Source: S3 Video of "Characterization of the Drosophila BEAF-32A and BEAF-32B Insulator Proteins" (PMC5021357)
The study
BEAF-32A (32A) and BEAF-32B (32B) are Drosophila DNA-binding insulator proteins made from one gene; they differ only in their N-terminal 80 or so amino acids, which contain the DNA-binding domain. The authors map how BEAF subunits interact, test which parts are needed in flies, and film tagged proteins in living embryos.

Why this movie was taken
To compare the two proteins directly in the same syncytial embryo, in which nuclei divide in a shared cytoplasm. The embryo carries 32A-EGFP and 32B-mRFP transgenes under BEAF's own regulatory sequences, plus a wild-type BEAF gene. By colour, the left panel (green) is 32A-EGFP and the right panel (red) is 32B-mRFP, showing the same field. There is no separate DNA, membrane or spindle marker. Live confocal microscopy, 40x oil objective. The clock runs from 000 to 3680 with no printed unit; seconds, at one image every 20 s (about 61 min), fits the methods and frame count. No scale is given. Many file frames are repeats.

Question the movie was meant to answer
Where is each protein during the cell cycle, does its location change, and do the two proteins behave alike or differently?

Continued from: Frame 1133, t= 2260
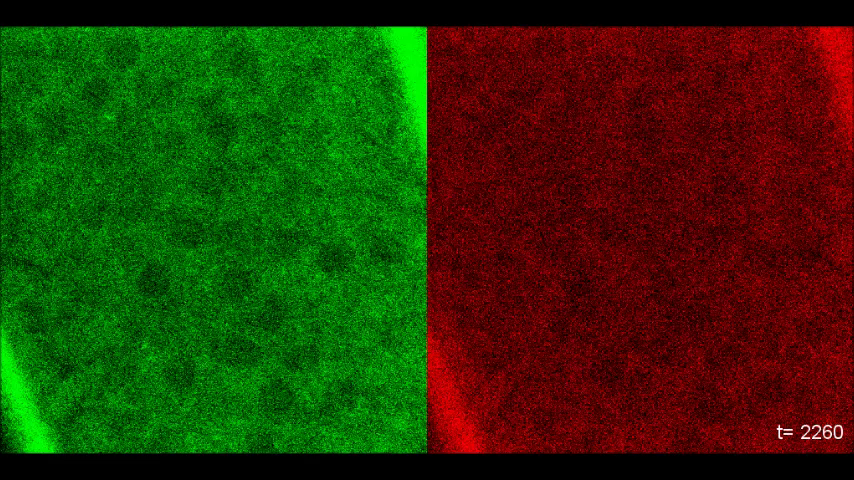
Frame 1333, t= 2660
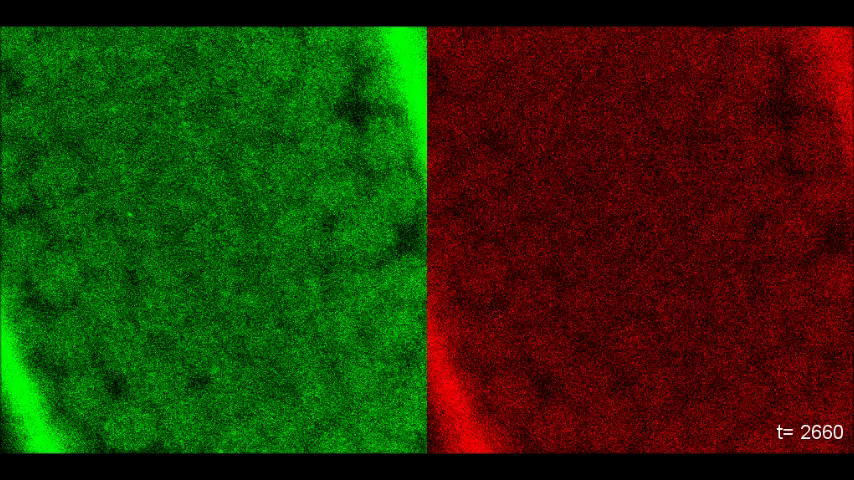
The embryo has completed its second division and re-entered interphase, with smaller, more crowded nuclei. From 2260 to 2320 many daughter nuclei become distinct discs low in both 32A and 32B, and they clear further until about 2400, repeating the sealing and growth seen after the first mitosis. 32B is clearly excluded again, which supports a reset each cycle, though its deficit is shallower, about 20% against 27% for 32A.

The discs then fade, and again 32B evens out first. In the clearest central nuclei the deficits are about 25% in 32A and 16% in 32B at 2500, 18% and 6% at 2600, and 11% and 1% at 2660. At 2640 a few nuclei are still dark in 32A where 32B shows none. So 32B again enters or is retained in nuclei ahead of 32A, earlier after mitosis than in the previous cycle.

Meanwhile rounded cytoplasmic buds, outlined by dark gaps in both proteins, appear at the margins and spread inward, and the embryo's outline continues to narrow. This fits the optical section moving toward the surface buds, which probably causes much of the fading that the two proteins share. Mitotic entry is unlikely, since this interphase would be far shorter than the last, whereas syncytial cycles normally lengthen, and no spindles are visible.

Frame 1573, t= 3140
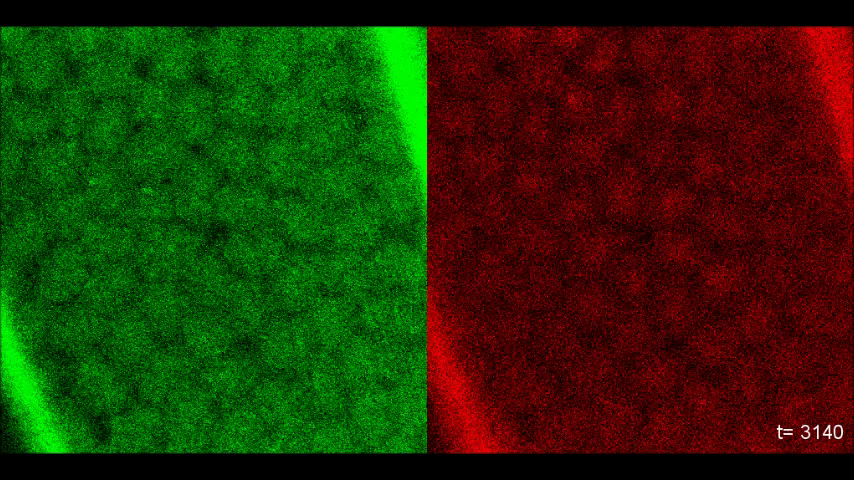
The embryo is still in an extended interphase, and the two proteins are diverging further: 32B is probably accumulating in nuclei above the cytoplasmic level while 32A barely rises. The dark-bordered domains spread inward from the margins until, by about 2900, they pave most of the field in both proteins, as expected for surface buds separated by furrows. From about 2900, faint 32B-rich patches smaller than the domains appear inside some of them, and by 3140 they are more numerous and distinct, about 16% above the rest of the domain. 32A is only about 9% higher at the same places, little more than the bulge of the domain itself.

Spindle enrichment brightened both proteins together in earlier mitoses, so a mainly 32B rise fits gradual import or chromatin retention better, perhaps through its own DNA-binding domain. It continues the trend in which 32B lost its nuclear deficit first. The patches are clearest along the middle of the field, where the section lies deepest below the curved surface, as expected for nuclei beneath the buds. No foci or spindles are resolved, and without a DNA marker the patches can't be proved nuclear. Bleaching can't readily explain a local gain of 32B.

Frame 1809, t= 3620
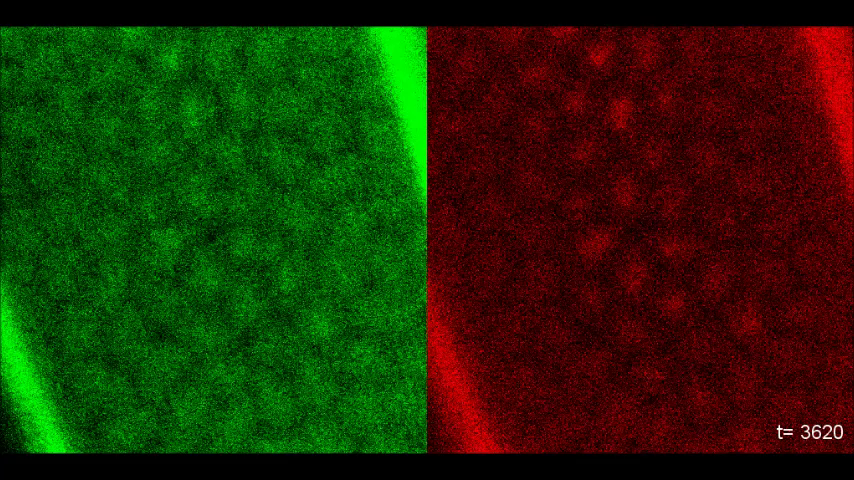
The nuclei continue to gain 32B through a long interphase, and 32A now follows weakly. From 3140 to 3620 the 32B patches hold their places, one per domain where they can be resolved, and slowly stand out more, from about 16% to 23% above the rest of their domains. Such stable, gradual enrichment strengthens the case that the patches are nuclei taking up or retaining 32B, without requiring a spindle.

32A rises only slightly at the same sites, to about 12% by roughly 3440, and then stays level to 3620. A few 32A patches become recognisable from about 3460, and several match 32B-rich sites. Delayed or weaker nuclear uptake of 32A fits this slow change. In the first mitosis both proteins flooded in and filled spindle ovals within about 100 units, and nothing so abrupt happens here. Some 32B patches look oval, but none tapers into a spindle.

This interphase has already lasted about 1,400 units, longer than the last. The two mitoses began about 1,500 units apart, or 25 minutes if the clock is in seconds. In other work cycle 13 lasts roughly 19 minutes (PMC5786337) and the cycle lengthens abruptly at cycle 14 (PMC7608951), so this is probably interphase 14. The wide onset of zygotic transcription then may help explain why nuclear BEAF appears now.

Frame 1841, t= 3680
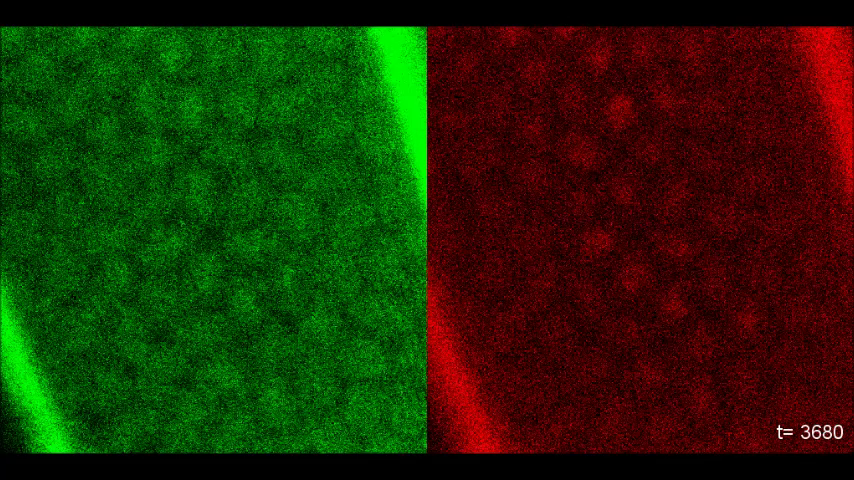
The nuclei show no further visible change by the end of the movie, and the embryo is still in its long interphase. In the first division, 32A and 32B reached clear spindle ovals within about 80 units of entering the nuclei. Here, over the last 60 units, the 32B-rich patches hold their places and stay about 21–23% above the rest of their domains, and none has tapered or lengthened.

32A remains faintly enriched at several of the same sites, at about 11–12%, with no step. This fits late, weaker nuclear uptake or retention of 32A better than envelope opening, though very early mitosis can't be formally excluded.

Overall, both proteins are excluded from young nuclei, mix at mitosis and share spindle enrichment. They differ in later interphase, when 32B loses its nuclear deficit first and accumulates earlier and more strongly, perhaps through its own DNA-binding domain or partners. Without a DNA marker, chromatin binding remains unproven.

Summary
The syncytial embryo repeatedly traps, releases and re-sorts a shared BEAF pool as its nuclear envelopes open and close. At 0–240, interphase nuclei hold under half the cytoplasmic level of both 32A and 32B. At 260–320, a mitotic wave lets both proteins in, probably through leaky envelopes. They fill spindle-shaped regions by 400, which divide and stretch at 520–560 and disperse by about 640. Daughter nuclei exclude both proteins again from 680, most deeply near 900, probably as envelopes seal and nuclei swell.

During the next interphase, 32B slowly evens out between nuclei and cytoplasm, nearly so by 1360 and fully by about 1500, while the same nuclei stay about a quarter low in 32A until 1720. A second mitosis, about 1760–2200, repeats the shared spindle enrichment, and smaller, more crowded daughters exclude both proteins again by 2320. Their dark discs fade by about 2660, 32B ahead of 32A, while the section also drifts toward the surface. From about 2900, 32B gathers in discrete patches, probably nuclei; 32A follows faintly, recognisable from about 3460. No third division begins by 3680, and the cycle lengths suggest that this is probably interphase 14.

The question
The movie answers this largely. Location changes with the cycle: both proteins are cytoplasmic in early interphase (0, 800), enter former nuclear space at mitosis (260–320), share spindle regions (400–560; again 1880–2100), and are excluded again afterwards.

They behave alike in mitosis, with similar timing and enrichment, but differ in later interphase. 32B loses its exclusion first in two successive interphases (1040–1720 and 2500–2660), and then accumulates earlier and more strongly (2900–3680). Noise and bleaching don't explain this, since averages over the same nuclei show it, and a focal shift should affect both proteins. The different tags could still contribute. Neither shows a resolved chromosome plate or foci here, so chromatin binding is untested without a DNA marker.

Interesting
First, both proteins enrich throughout the spindle region and along late-anaphase strands, rather than in a chromosome plate. In the authors' companion movie with a histone marker, 32A also fills the spindle and is only 5–10% brighter over chromosomes than elsewhere in it. This could be soluble protein in an organelle-free compartment, a spindle matrix, or weak spindle binding. In another companion movie, a few bright 32A spots lie inside spindles and move to their ends, so a small bound pool, on chromosomes or poles, is possible. I am confident of the enrichment, not its cause. Inert fluorescent proteins of similar size, filmed beside histone and tubulin markers, would separate these.

Second, 32B accumulates most visibly in the longest interphase, which lasts at least 1,400 clock units. Nuclear uptake may be limited by interphase length, or may increase near the wide zygotic genome activation of cycle 14. In the companion movie of a germ-band embryo both proteins are clearly nuclear, so the difference is probably one of timing rather than ability. My confidence is fairly high for the rise, low for the cause. Swapping tags and N-terminal domains, lengthening interphase, and blocking transcription would test this.

Third, nuclear entry at 260–320 sweeps across the field, so BEAF may report when envelopes become permeable to large proteins. I am fairly sure of the gradient. A Cdk1 activity sensor filmed with a nuclear-pore marker could show whether Cdk1 activity sets its timing.

